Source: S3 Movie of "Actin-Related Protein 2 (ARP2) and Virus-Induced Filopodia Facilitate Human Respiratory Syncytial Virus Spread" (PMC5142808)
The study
The authors knock down the actin-related protein ARP2 with siRNA in human lung epithelial A549 cells, infect them with RSV or leave them uninfected, and test what ARP2 does in infection and in cell behaviour.

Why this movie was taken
It is the uninfected, non-knockdown control in a set of four live-imaging conditions (control or ARP2 siRNA, each mock-infected or infected with GFP-expressing RSV). Red F-actin-A549 cells stably express an actin-binding peptide (LifeAct) fused to a red fluorescent protein, so red reports F-actin. Cells received a negative control siRNA for 48 h and were then mock-infected; no GFP virus was added. Single panel, confocal, 63x oil objective, sparsely seeded cells. One image about every 6 min, from 24 to 48 h after mock infection. The printed clock (h:min:s) starts at 0:00:00, so zero is about 24 h after mock infection; the last frame reads 23:57:26. The colour bar is labelled Time. No scale bar is given.

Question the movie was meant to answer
What do the shape, F-actin, cell edges and movement of uninfected control cells look like over about a day?

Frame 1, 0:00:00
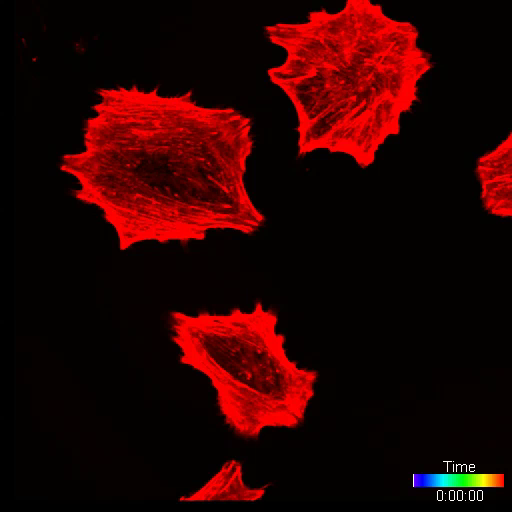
These A549 lung epithelial cells are well spread and under tension, each holding its shape through an actin cytoskeleton anchored to the substrate. LifeAct marks their F-actin: long parallel bundles, probably contractile stress fibres, cross the larger cells, while edges arch inward between pointed corners, as expected where myosin-driven tension pulls a membrane held at discrete adhesions. Neither myosin nor adhesions are labelled, so that part is inferred.

In motile cells generally, ARP2/3 nucleates branched actin that pushes lamellipodia forward, formins and bundling proteins support filopodia and stress fibres, and contraction retracts the rear. Here ARP2 should be intact and no virus is present, so the coming day gives the baseline for judging knockdown and RSV infection.

At this moment the cells sit apart, with free edges on nearly all sides. Short F-actin spikes stud their margins; they could be small filopodia or retraction fibres, which one frame cannot separate. The smallest complete cell concentrates F-actin in a broad peripheral band around a dim oval centre, probably the nuclear region, dotted with small actin puncta; signal saturation hides finer structure in that band. No cell shows an unmistakable front and rear, so direction of movement remains open.

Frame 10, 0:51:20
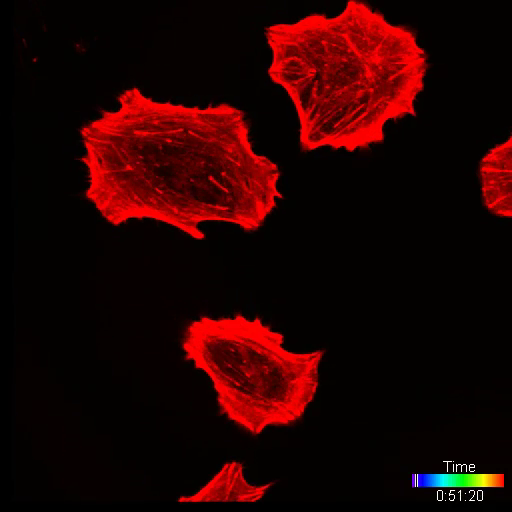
The largest complete cell tests two opposite directions and then commits to one, so direction, open at the start, is resolved for this cell. Its left tip shortens first. By 17 min, faint sheets emerge from both the left and right margins, and they widen by 23 min. By 34 min the left sheet and the lower-left corner have withdrawn, while the right sheet extends and then fills with F-actin and edge spikes, replacing a concave margin with a bulging one. They are probably thin lamellipodia, in which branched actin pushes first and bundles then stabilise the survivor; faint, smooth fronts could also be ruffles or blebs, but the right sheet's persistence argues against a simple bleb. A short bundle inside stays nearly fixed as the margins shift, as expected if it is anchored to the substrate.

The upper-right neighbour bridges its deep notch, leaving an F-actin ring there, and pulls in its lower corner. The smallest cell rounds its upper-left corner and draws its right side into a point. Both remodel with little net travel.

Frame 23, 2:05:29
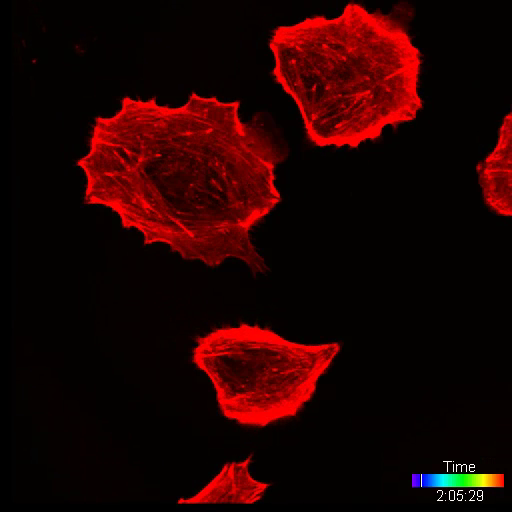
The largest cell now explores its surroundings in turns, pushing from one stretch of margin after another. Faint F-actin sheets appear along its top by 1:14, at the lower left by 1:31, then farther right along the lower edge, where they fill the concave notch by 1:42. The right-hand margin barely advances, so my earlier "commits to one" direction was too strong: that sheet survived without setting a lasting front.

The lower sheet becomes ruffled with spiky, scalloped edges, while the old edge bundle seems to remain inside as a long stress fibre ending near the former corner. Probably branched actin extends the membrane beyond an anchored contractile cable, and new adhesions then hold the gain. A farther tongue at 1:54 has shrunk to a fibrous tail by 2:05, as another faint sheet opens toward the upper-right neighbour.

That neighbour loses its F-actin ring and straightens its left edge. The smallest cell extends its right point while withdrawing its lower tip and left edge, a modest, still tentative polarity.

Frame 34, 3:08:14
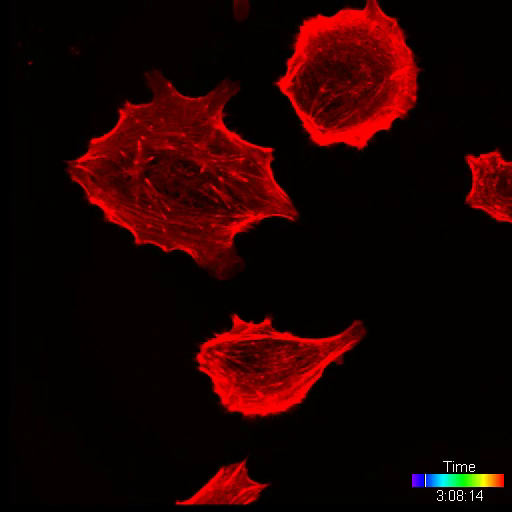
The largest cell keeps probing in several directions, but now stretches between opposite points. Its sheet toward the upper-right neighbour narrows into a spiky corner by 2:28, while a right-hand tongue gains F-actin fibres and persists as a long point. Faint sheets then open on the left by 2:39 and along the top by 2:45; the top sheets become two horns, and another appears below by 3:08. Probably branched actin spreads each sheet, adhesions hold a few spots, and contraction draws the margin between them into arcs. The long lower-left stress fibre fades after 2:28, so that cable was temporary.

The right-edge cell makes the interval's most abrupt change: its whole visible part withdraws within one 6-min step, between 2:17 and 2:23. F-actin returns at the same level as a small process from 2:28, and by 2:51 pushes out several spiky lobes that merge into a cornered margin by 3:02. Sudden contraction then many-lobed respreading would fit division just out of view, but no furrow or sister shows, so a simple retraction or an incoming neighbour remains possible.

The upper-right neighbour pulls in its upper-left side, mostly after 2:45, and becomes rounder, with a broad F-actin rim; cortical contraction is likely, early mitotic rounding unproven. The smallest cell lengthens its right point into an arm with a faint, blunt tip, yet its body barely follows.

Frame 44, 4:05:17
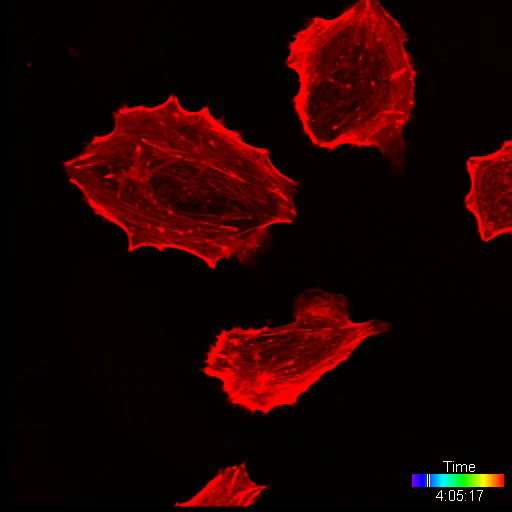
The largest cell turns probing into smoother spreading: it abandons its lower tongue, which shrinks to a spiky tail by 3:19 and a corner by 3:37, and its two upper horns give way to a scalloped margin. A faint F-actin sheet then opens beside the right point at 3:48, becomes spiky by 3:54 and is edged by a firm F-actin rim by 4:05, as another sheet enters the notch below. The right point barely moves, so it probably acts as an anchor beside which branched actin fills the concavity.

The upper-right neighbour loses much of its broad F-actin rim, elongates, withdraws its left point and sends a faint tongue from its lower right after 3:54. This respreading weakens my mitotic-rounding suggestion and favours a passing contraction.

The smallest cell advances its arm slightly and draws in its left margin, but a small bulge on the arm's upper flank at 3:54 becomes a broad lobe by 4:05. Its internal F-actin texture suggests a ruffling lamellipodium more than a simple bleb, adding a competing direction to the arm's polarity.

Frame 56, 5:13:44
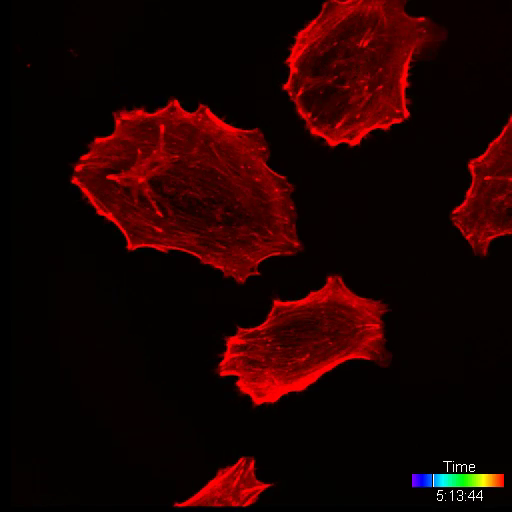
The smallest cell turns its narrow arm into a broad front, its clearest polarity so far. Its flank lobe shrinks to a spiky stub by 4:17, buds again at 4:28 and is a firm corner by 4:40; faint F-actin sheets then open below the arm by 4:51 and above it by 5:02. The left margin draws in meanwhile, but the arm's tip hardly advances, so the cell broadens more than it travels. The lobe therefore joined the arm's direction rather than competing with it. Probably branched actin fills the gaps between adhesions while contraction pulls in the rear.

The largest cell overruns its right point, so any anchor there was temporary, and leaves a new corner lower down. It probes toward the upper-right neighbour at 4:40 and downward at 4:51, each ending as a corner, while its left tip retracts. Its long stress fibres fade as a star of F-actin bundles lengthens inside, perhaps a contractile aster or a dorsal structure.

The upper-right neighbour withdraws its lower tongue by 4:28 and pushes from its upper right instead.

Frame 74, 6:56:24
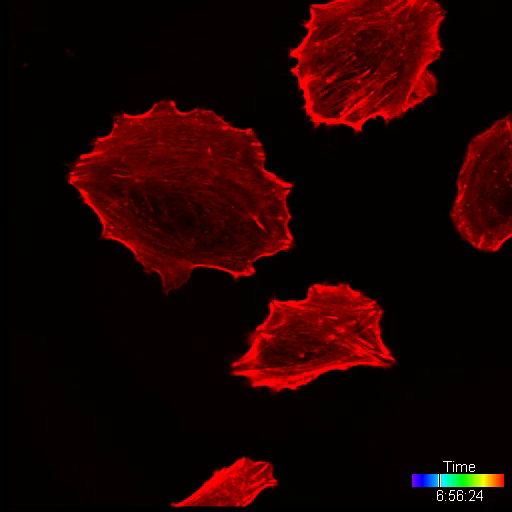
The right-edge cell changes from a tense, cornered shape to an evenly spread one. Faint sheets open at its lower tip by 5:30 and on its upper flank by 5:48. Its notches then fill, and by 6:22 its visible margin is smoothly convex. Curved F-actin bands parallel to that edge by 6:56 are probably transverse arcs, which in other spreading cells form from lamellipodial actin swept inward.

The upper-right neighbour builds thicker parallel bundles, most clearly from 6:05 to 6:39, suggesting rising tension between adhesions. It still protrudes, adding a small right-hand lobe by 6:56.

The largest cell dismantles its F-actin star, mostly after 6:05, with little change in outline, so the star was probably not a main load-bearing structure. A faint sheet at its lower left at 6:05 becomes a broad protrusion, then narrows to a tail.

The smallest cell narrows its lower right front to a point by 5:30 and spreads upward from 6:05 while its left end retracts. The polarity I called clearest was therefore short-lived.

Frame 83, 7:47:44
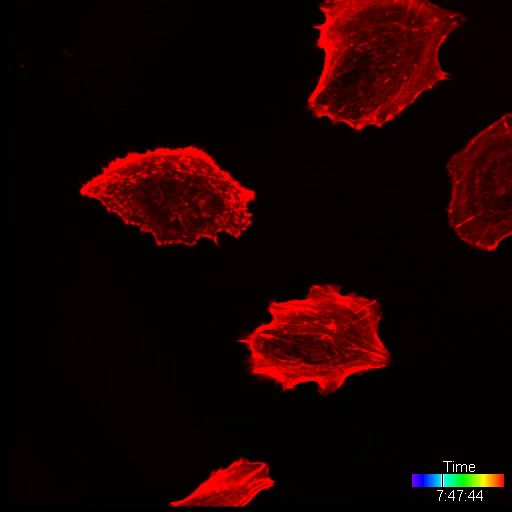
The largest cell abruptly gives up its spread shape, losing more than half its footprint within a single 6-min interval, 7:42 to 7:47, after holding its area nearly steady until 7:36 and trimming only slightly by 7:42. Its long F-actin bundles vanish, leaving a thick upper rim, dense puncta and short edge spikes. Probably its adhesions released while cortical contraction pulled the margin in; the puncta may be microvilli or folds of slack membrane. Mitotic rounding is the leading explanation, but the cell is still pointed and no chromosomes are labelled, so apoptotic contraction or simple detachment remains possible. Rounding up or respreading would help decide.

The upper-right neighbour shifts its body away from this cell: faint sheets open on its right side at 7:13 and, lower down, at 7:30, each becoming a pointed corner as its left margin withdraws. Its thick parallel bundles fade by 7:47, so that tension-bearing array was temporary.

The smallest cell extends a lower tongue at 7:13, cuts it back to a stub by 7:24 and retracts its lower left point, becoming more compact.

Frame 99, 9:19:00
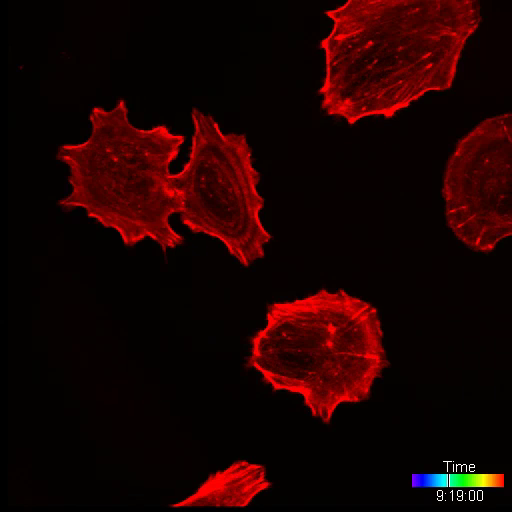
The largest cell divides, which settles its earlier contraction as mitotic rounding and rules out apoptosis or simple detachment. It shrinks to a compact body by 8:04, F-actin gathered in cortex and clumps, with one lower-right tail still attached. Between 8:16 and 8:33 it splits into two daughters across its long axis, leaving a narrow, F-actin-rich junction, probably the remains of an actomyosin contractile ring.

Both daughters respread quickly, most of it by 8:50. The left one pushes out lobes that broaden and merge, probably through branched actin; the right one spreads around the old tail, suggesting that retained adhesions guide it. Its curved F-actin bands parallel to the outer margin are probably transverse arcs. They pull apart yet stay joined at 9:19 by a broader, dimmer neck; abscission can't be judged, since a thin bridge and a cell-cell contact would look alike.

The lower cell smooths its outline and turns a faint sheet at 8:50 into a lower point. The upper-right neighbour fills its right notch and gains short oblique bundles.

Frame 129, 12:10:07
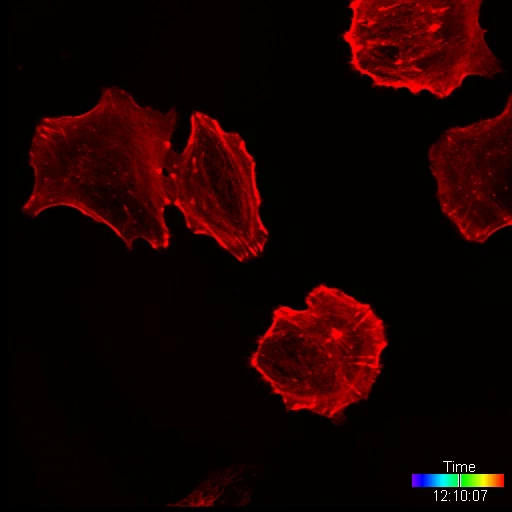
The two daughters, though sisters, now behave differently. The left one keeps spreading away from its sister: faint F-actin sheets open along its top by 10:16, at its upper left by 10:33 and at its lower left by 11:41, and its many lobes give way to a few corners joined by tense, inward arcs. The right one holds its outline while its curved arcs are partly replaced by lengthwise bundles ending at its lower tip, probably contractile fibres on maturing adhesions. Their neck opens into gaps bridged at several F-actin-rich spots by 12:10, which favours cell-cell contact over a single remaining bridge; abscission remains unproven.

The bottom-edge cell loses all visible F-actin signal within one 6-min step, between 9:30 and 9:36. Dim fibres reappear near its base by 9:48 and by 11:18 fill nearly the same outline, so an unrelated cell crawling in is unlikely. The cell may have rounded up and respread over its old attachments, or lost its reporter or actin and recovered; the slow, dim return contrasts with the quick respreading of the two daughters, so the cause stays open.

The right-edge cell loses its even spread by 9:47, pulling a concave edge between two corners, then mostly refills it by 10:44 as its transverse arcs fade. The upper-right neighbour withdraws its lower-left side and sends a faint sheet rightward by 12:10. The lower cell stays nearly in place; its upper-right protrusion at 11:41 is gone by 12:10, while radial bundles persist.

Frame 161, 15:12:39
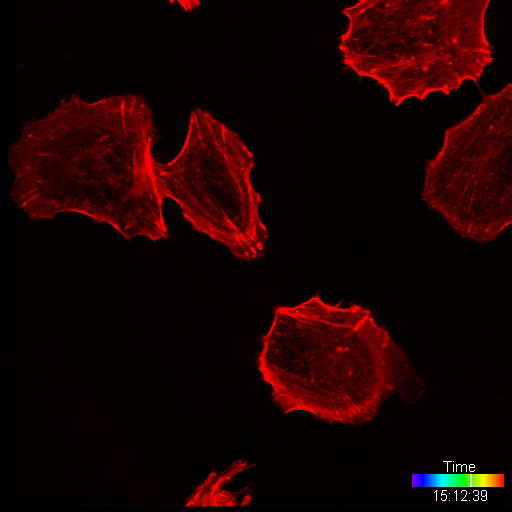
The two daughters consolidate their attachment while pulling against it. The several F-actin-rich bridges merge into one narrow neck, and the left sister builds a thick bundle along its facing edge, clear by 13:41 and strongest at 15:12. This probably carries tension across the junction. The single neck weakens my argument from multiple bridges, so a persisting intercellular bridge remains possible. The left sister's outer edge becomes broad and convex behind a faint sheet, while the right sister's lower tip stays put, with bundles ending there as expected at stable adhesions.

The lower cell fills its top notch by 12:38, then withdraws a lower point by 13:41 and a lower-left sheet by 14:44. By 15:12 a faint right-hand sheet with a looped tip appears, most radial bundles are gone and a curved peripheral band dominates, suggesting a switch from anchored spokes to arcs.

The upper-right neighbour pushes a faint tongue onto the right-edge cell by 12:56. The contact narrows to a thin F-actin strand by 13:13, a second strand appears by 14:21, and at least one still spans them at 15:12. These are probably retraction fibres left as the touching membranes pulled apart. Two unrelated-looking neighbours can thus form the same kind of link the sisters have.

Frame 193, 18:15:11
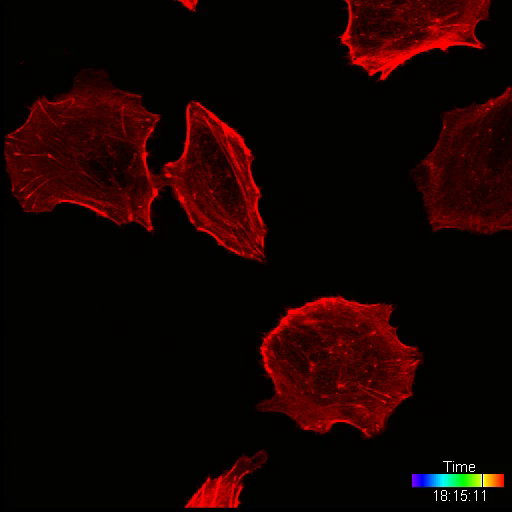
The two daughters relax their mutual pull as their link thins. The left sister's thick facing bundle fades and that edge draws back, leaving a narrow, dim neck by 18:15; fading tension would fit, though a stretched bridge and a failing contact still look alike. The left sister instead builds bundles fanning into its outer margin, then opens a faint sheet on top, while the right sister tapers its fixed lower tip to a point.

The upper-right neighbour lets its strand to the right-edge cell fade almost to nothing after 15:30, links again by 16:10 and has lost the strand by 17:12, so this contact is made and broken repeatedly. F-actin then gathers along its lower margin, which pulls up into a thick concave cable by 18:15, probably a contracting rear. The right-edge cell keeps a smooth convex margin until about 17:24, with concentric arcs clearest before 16:43, then regains corners and concave edges by 18:15.

The lower cell extends two downward tongues at 16:15, withdraws them by 16:43, then broadens rightward. Radial bundles return there as the peripheral band fades, so its switch to arcs was reversible.

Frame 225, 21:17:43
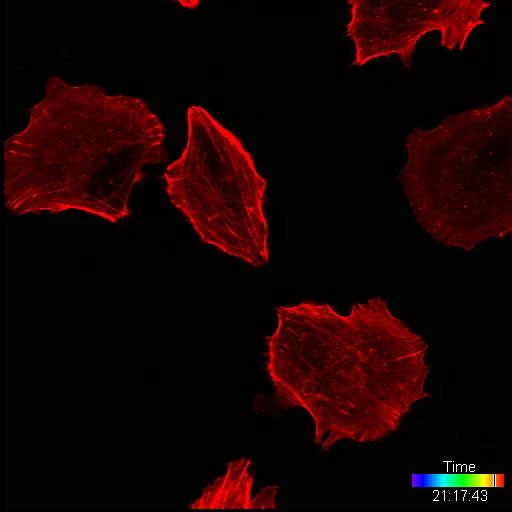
The two daughters make new contacts while their old link fails. The left sister pushes a faint F-actin sheet from its upper facing flank and touches the right sister by about 19:12, enclosing a gap above the neck; this second contact narrows to a fine thread by 19:35 and is gone by 20:32. The older neck is still substantial at 20:15, thins to a thread by 20:32 as the lower facing corner draws in, and is barely traceable by 21:12. At 21:17 another small front from the left sister reaches the right one just above it. The sisters can therefore link without dividing, which favours cell-cell contact or tethers over late abscission. In human colon carcinoma cells the midbody lasts about 35 min (PMC4855533), far less than the nearly 13 h here, but F-actin alone cannot date abscission.

The right sister keeps its shape and long bundles with no obvious recoil, suggesting that substrate adhesions, rather than the neck, hold it.

The lower cell turns a faint upper-right sheet at 18:43 into a firm margin by 19:17, then pulls its lower-left edge into a smooth concave cable by 20:49. A faint lobe escapes beyond that cable by 21:17, a bleb or new lamellipodium, so contraction there has not fixed a rear.

The right-edge cell respreads into a convex margin by 19:46. The upper-right neighbour replaces its thick lower cable with a deep notch and spiky corners, so that contracting rear was temporary too.

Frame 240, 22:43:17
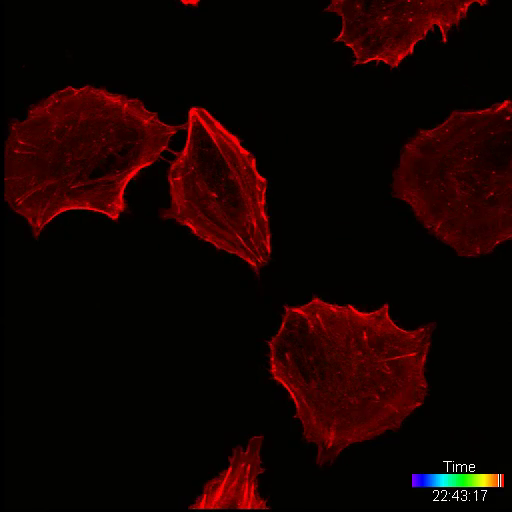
The two daughters lose all visible contact, then touch again within about half an hour, so their contact is reversible. The front that met the right sister at 21:17 draws back to a trace by 21:29, and no link is detectable from 21:46 to 22:03, about 13 h after cleavage; the right sister again shows no recoil. The left sister pushes a new faint F-actin sheet toward it from 22:09 and reaches it by 22:20; by 22:43 that front has narrowed to a point and a few thin strands, probably retraction fibres left where the membranes had stuck. Multiple bridges thus form again without cytokinesis, strengthening the contact explanation for their earlier links, though this doesn't date abscission. The left sister also pulls its lower edge into a concave cable between two corners.

The lower cell fills its notches in turn. Its faint lower-left lobe is a spiky corner by 21:29, favouring a lamellipodium over a bleb. Sheets then open at the top (21:46), upper right (22:03), lower left (22:14) and below (22:26), the last shrinking to a tail. A short bundle near its right margin hardly moves, as expected if substrate-anchored.

The upper-right neighbour shifts leftward, withdrawing its lower-right lobe to a spike.

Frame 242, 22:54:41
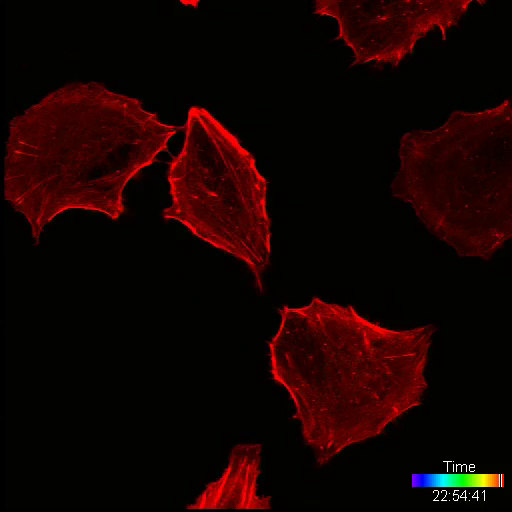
The lower cell loses an adhesive corner and lets tension redistribute along its upper-right margin. The spike between two small notches is still present at 22:48, but by 22:54 one long, smooth F-actin cable arcs between the corners on either side. Probably that adhesion released, and actomyosin tension merged two short arcs into one wider arc held by the survivors. The bundle near its right margin stays put, so the release was local. Its lower tail shortens too.

The sisters remain tethered, but their lower strands now converge toward a V. Thin, taut links without a widening front fit retraction fibres better than a strengthening junction. The right sister extends a thin process from its long-fixed lower tip, and its faint lower-left sheet condenses into an F-actin-rich spike, probably a stabilised lamellipodium. The left sister lengthens its lower-left corner.

The upper-right neighbour pushes a point leftward, continuing its shift. Brief dimming of the left sister and bottom-edge cell at 22:48 probably reflects focus, not F-actin loss.

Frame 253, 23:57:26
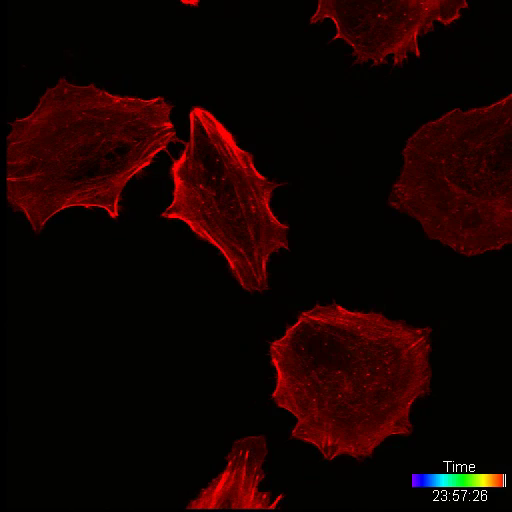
The lower cell spreads into nearly all its concave margins, ending round and finely scalloped. Faint F-actin sheets open at its lower left by 23:06 and lower right by 23:17, then its upper-right arc fills by 23:34. Probably branched actin pushes past the tense cable; F-actin bands parallel to the new top edge may be cable remnants or transverse arcs. The bundle I called substrate-anchored has faded, so any anchor there was temporary, while short radial bundles persist at the upper-right corner.

The right sister turns its thin tip process into a blunt protrusion: a faint sheet surrounds it at 23:17 and long bundles reach into it by 23:23. Its long-fixed end can therefore advance. New right-hand corners follow by 23:34. The left sister pushes twice along its top, each sheet becoming a corner, and thin tethers still join them.

The day's baseline is thus restless: these control cells protrude, brace and retract repeatedly. Travel is slow but real for some. The lower cell's centre ends about 0.8 of its starting diameter from where it began, and the upper-right neighbour has moved largely out of view, whereas the right sister's body has barely shifted.

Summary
These A549 cells hold a spread shape through F-actin tension on substrate attachments, while their edges keep testing new ground. Typically a faint LifeAct-labelled sheet emerges, gains spikes or bundles, and becomes a corner or withdraws; the margin between corners then arcs inward. Branched actin, myosin and adhesions probably drive this cycle, but none is labelled.

Over the first 7 h the largest cell probed in several directions. It then contracted (7:42-7:47), divided (8:16-8:33) and had largely respread as two daughters by 8:50. The sisters added a second contact around 19:12, had no visible link from 21:46 to 22:03 and touched again by 22:20. Other neighbours also joined and parted (12:56-17:12), so contacts are reversible. Two cells cut by the field changed abruptly: the right-edge cell withdrew between 2:17 and 2:23 and respread with spiky lobes by 2:51, perhaps a division out of view; the bottom-edge cell lost its signal between 9:30 and 9:36 and slowly refilled the same outline, cause unknown. The lower cell passed through an elongated, one-armed shape at 4:05 and a compact one at 9:19, and was broad and round by 23:57.

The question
The movie clearly shows shape, F-actin and edge behaviour, but answers movement only partly. Uninfected control cells are broad, polygonal to rounded, with stress-fibre-like bundles, F-actin-rich rims and short spikes (0:00, 9:19, 23:57). Faint sheets repeatedly open and convert to corners or retract (4:05, 18:15). Movement is slow and uneven: the lower cell ends about 0.8 of its starting diameter from where it began, nearly three quarters of that by 9:19; the upper-right neighbour moves largely out of view; the right-edge cell extends further into the field; and the right sister's body stays nearly in place. With about half a dozen cells, several cut off by the field, and no scale bar, absolute speed and typical persistence remain unknown. ARP2's role needs the knockdown movies.

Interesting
1. The largest cell's F-actin star dissolved by 6:56, under an hour before rounding. It may mark remodelling before mitosis, since in HeLa cells adhesions shrink through G2 and actin shifts to the periphery (PMC6122981). Confidence is low, from one cell. Test: image LifeAct with a cell-cycle reporter and paxillin across many divisions.

2. The sisters diverged: the right one respread around a retained tail and kept an elongated, bundled shape, while the left became broad. Inherited adhesions may guide shape, as retraction fibres keep a memory of interphase attachment in other cells (PMC7614879). The difference is clear; the cause is uncertain. Test: label integrins through mitosis, cut the tail by laser, or divide cells on micropatterns.

3. The lower cell's footprint grew about 1.5-fold (1.75-fold from its smallest, at 2:05) while its mean LifeAct signal fell by about half. Its summed signal was nearly the same at 2:05 and 21:17, so spreading the same F-actin thinner may explain most of the dimming; bleaching offset by new reporter, focus and early saturation could also contribute. I am confident of the enlargement, not of any F-actin loss. Test: measure volume and area, with phalloidin staining and an unbleached control.

